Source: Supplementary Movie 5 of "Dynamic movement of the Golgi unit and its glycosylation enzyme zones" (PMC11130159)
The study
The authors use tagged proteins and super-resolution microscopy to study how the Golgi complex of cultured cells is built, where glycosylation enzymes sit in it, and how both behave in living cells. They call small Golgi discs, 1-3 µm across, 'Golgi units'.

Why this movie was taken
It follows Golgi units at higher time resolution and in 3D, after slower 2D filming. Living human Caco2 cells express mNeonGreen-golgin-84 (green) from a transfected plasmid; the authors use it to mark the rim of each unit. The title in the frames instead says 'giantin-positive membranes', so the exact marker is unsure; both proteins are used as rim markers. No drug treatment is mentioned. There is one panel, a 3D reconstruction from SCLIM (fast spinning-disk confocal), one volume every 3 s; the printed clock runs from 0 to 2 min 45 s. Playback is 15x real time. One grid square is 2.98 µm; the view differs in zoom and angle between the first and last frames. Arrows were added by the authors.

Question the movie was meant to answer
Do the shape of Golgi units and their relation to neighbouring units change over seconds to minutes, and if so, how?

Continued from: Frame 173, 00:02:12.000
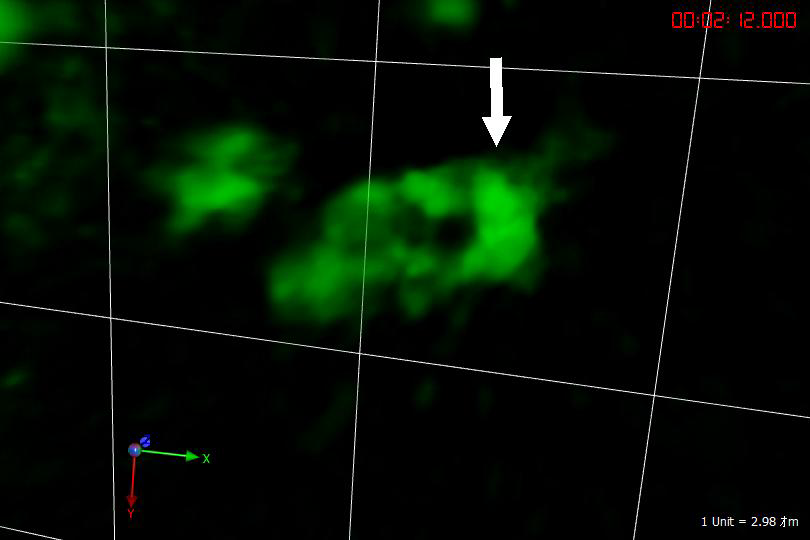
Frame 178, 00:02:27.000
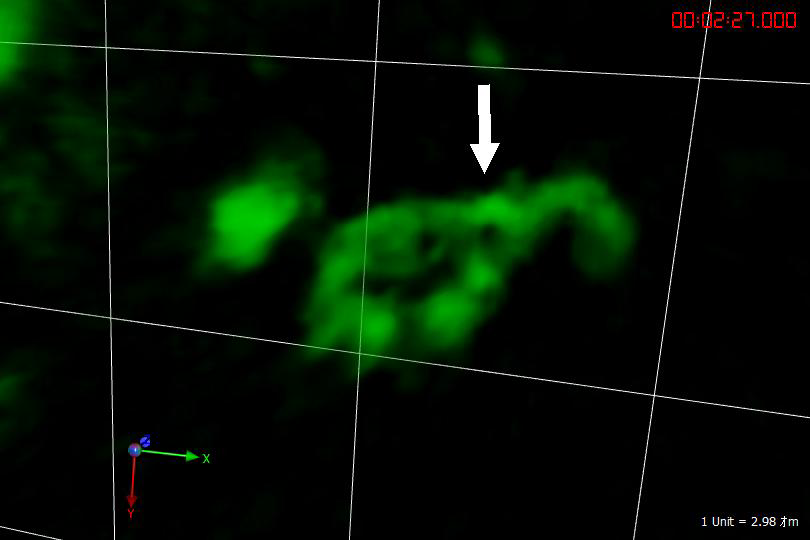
The joined Golgi unit is passing rim membrane into a growing outgrowth, the stage before scission. At 135 s a process reappears at the outer end, where only haze lay at 132 s, so the first process may only have dimmed. By 138 s it is a curved stalk over 1 µm long beside a bright knob on the rim. By 141 s the knob has shrunk while the outgrowth is thick and the ring tapers into it, which fits golgin-bearing membrane flowing outward.

The outgrowth bends into a hook by 144 s, and by 147 s it is a thinner arch nearly 2 µm long with a dim, swollen tip. The hook appears from both angles, so the bend is real. Motors pulling along a curved microtubule could bend it, as could a peeled-out stretch of rim. It is still joined at the arrow, while an unconnected spot lies beyond it.

The neighbour is briefly linked to the ring by dim marker at 135 s, as from the first angle. By 144 s it has drawn back, and at 147 s it is close again with only very faint signal between them.

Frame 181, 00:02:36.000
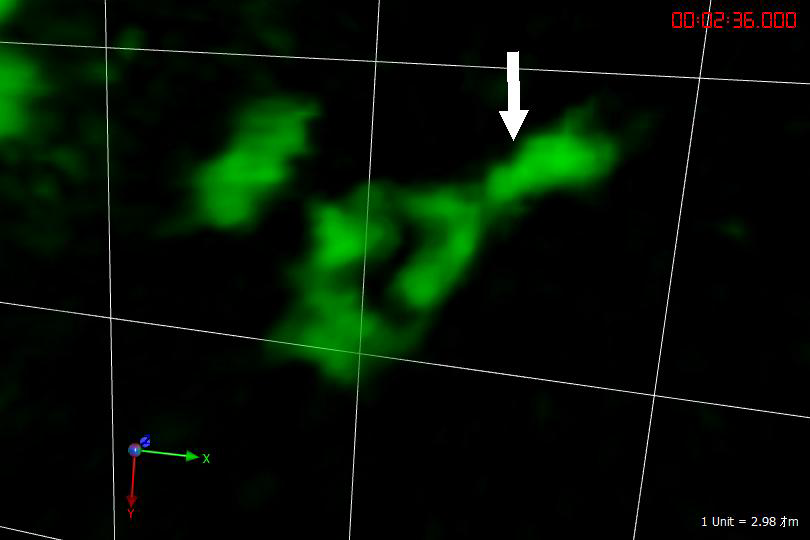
The Golgi unit is now narrowing the link to its outgrowth, so that rim membrane collects in an outer bulb joined by a thin neck. At 150 s the hook has shortened into a thick stalk running straight into one flank of the ring, while the opposite flank ends at a dark gap. This briefly fits a stretch of rim peeling outward, but the gap has closed by 153 s, so a golgin-poor patch or tilt is more likely than a broken rim.

By 153 s the outgrowth is a compact, bright bulb, separated from a bright rim patch by a dim constriction at the arrow. At 156 s the bulb is drawn into a bar over 1 µm long, and the ring tapers to a point toward it, as if under tension. Motor pulling on a thinning neck would explain this, though neither motors nor scission proteins are labelled. Faint marker still spans the neck, so separation is not yet clear. The neighbour elongates but stays apart.

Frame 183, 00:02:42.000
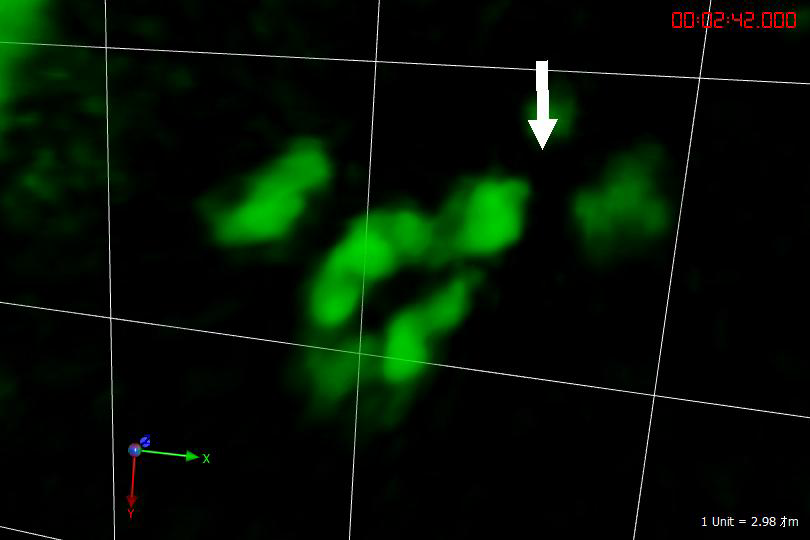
The Golgi unit now parts from its outgrowth in this view too, so an accidental overlap or gap at one viewing angle is an unlikely explanation for the split. By 159 s a narrow gap crosses the outgrowth, with a compact fragment about 0.5 µm wide and a smaller spot beyond it. By 162 s the gap at the arrow is dark and about 0.4-0.5 µm wide, and the outer membrane is a dim, diffuse piece about 1 µm across, perhaps the two fragments brought together.

The break lies farther out than the thin neck at 156 s, so the cut probably came within the outgrowth rather than at its base. The unit keeps the inner part of the outgrowth, which shortens into a thick knob at its rim. Scission of a pulled tubule followed by recoil would fit, though an unlabelled tether could persist.

A separate spot beside the arrow was already present, unconnected, in most volumes since about 144 s, so it is not a product of the split and is probably an independent carrier or another unit. The remaining rim is patchy but still surrounds a dark centre, while the neighbour draws nearer without visible contact.

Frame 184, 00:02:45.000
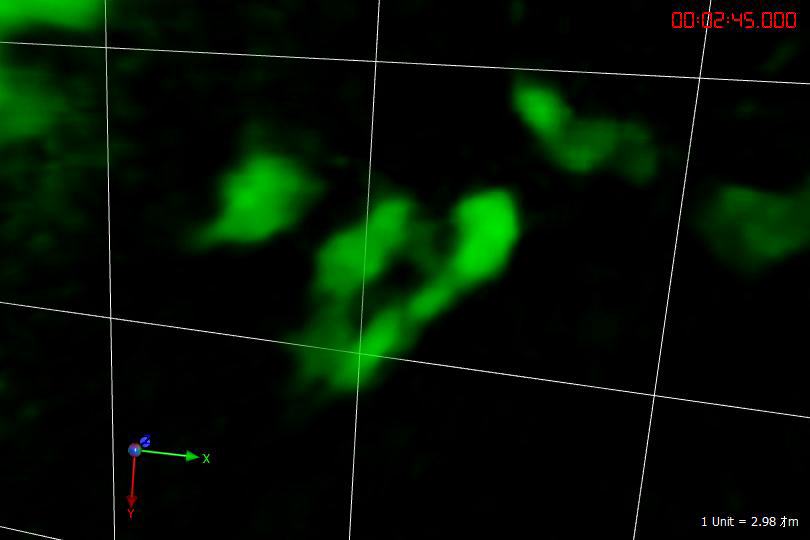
The parted Golgi unit remains separate after the split, and its knob is being taken back into the rim. At 162 s the knob joined one flank by dim marker and faced a dark gap on the other; now it runs straight into that second flank, while the first is linked only faintly. This fits golgin-bearing membrane redistributing along a rim that is still whole, with tilt contributing.

Outside the unit, two pieces now lie beyond the knob. The dim one, about 1.7 µm away, is most likely the detached membrane: it keeps the diffuse look of the piece at 162 s and has moved outward by about 1 µm in 3 s, a speed microtubule motors could give. The bent one, about 1.5 µm long and roughly 0.6 µm from the knob, begins where the separate spot lay before and after the break, so it is probably that element brightening as it arrives. Its dim tail could still include some of the released membrane, because 3 s between volumes is too long to track either piece with certainty.

The neighbour rounds up into a compact body with a thin tail, without visible contact.

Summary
Golgi units are discs in which cargo is glycosylated and sorted, and the tagged rim golgin outlines each around a marker-poor centre. At 0 s, a larger and a smaller unit in this Caco2 cell form a figure of eight divided by a band of rim marker, which the authors call a partition, with a separate neighbour nearby. Within seconds all three deform and shift. The pair's waist thins at 18 s but recovers. The neighbour touches the pair at 30 s and 39 s, retreats by 42 s, and makes dimmer brief contacts at 84 s and 135 s without a lasting link. The partition is still distinct at 45 s; from about 54 s the pair mostly shares one outline around a long dark centre, with patchy partitions returning near 126-132 s. Its outer end repeatedly extends thin processes and blobs (42-99 s), some perhaps shedding small pieces. From 123 s a process grows, thickens and bends by 147 s, and by 159 s a dark gap separates its outer part. The remaining stub merges back into the rim by 168 s, and at 171 s marker again divides the ring's interior. Fusion followed by motor-driven pulling and scission is probably the simplest account, but motors, scission proteins and membrane continuity were not tested.

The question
Yes: both shape and relations change within seconds. Rims open, close, bend and thicken between volumes 3 s apart. The neighbour's contacts each last only a few seconds, whereas the pair stays joined and comes to share one outline (54 s, 66-120 s). One end then draws out (135-156 s) and parts (159-165 s). Replay from a second angle shows the main events again, so overlap in one view is unlikely to explain them, although it is the same recording. The movie answers clearly that units remodel, but only partly how. A rim marker cannot prove fusion, scission or exchange of contents, only three units in one cell were followed closely, and the golgin is expressed from a plasmid. The authors' golgin-84 knock-in cell also shows a unit detach and later reattach over minutes, so overexpression is unlikely to explain such behaviour entirely.

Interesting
First, rim marker beside the junction fades and returns repeatedly (0-30 s, second angle). Golgin-rich membrane may flow along the rim, exposing stretches that tether poorly. I am moderately sure the signal changes, less sure why, since tilt contributes. A second rim protein plus a general membrane dye would help, as would photobleaching part of a rim.

Second, an outgrowth over 1 µm long bends, narrows and parts, and the stub then shortens (135-168 s). This suggests tension and release of a piece larger than a typical vesicle. Separation is likely. The released piece is probably the dim one that moves off, because the brighter one nearby continues a spot present before the split. Pulling along microtubules is not the only option: in the authors' nocodazole movie gaps still open between units within about 1.5 min as microtubules are lost, and in HeLa cells myosin II with KIF20A promotes fission of RAB6 carriers at Golgi hotspots [PMC5665954]. Photoactivating the outgrowth would track it; labelled microtubules and acute dynein, kinesin or myosin inhibition would test pulling.

Third, the partition present at 0-45 s opens, a band crosses the shared ring again near 129 s and vanishes, and one reappears at 171 s. Merging may be incomplete or reversible; I have low confidence. Labelled enzymes photobleached in one half would show whether the interiors exchange contents, with longer filming to test persistence.

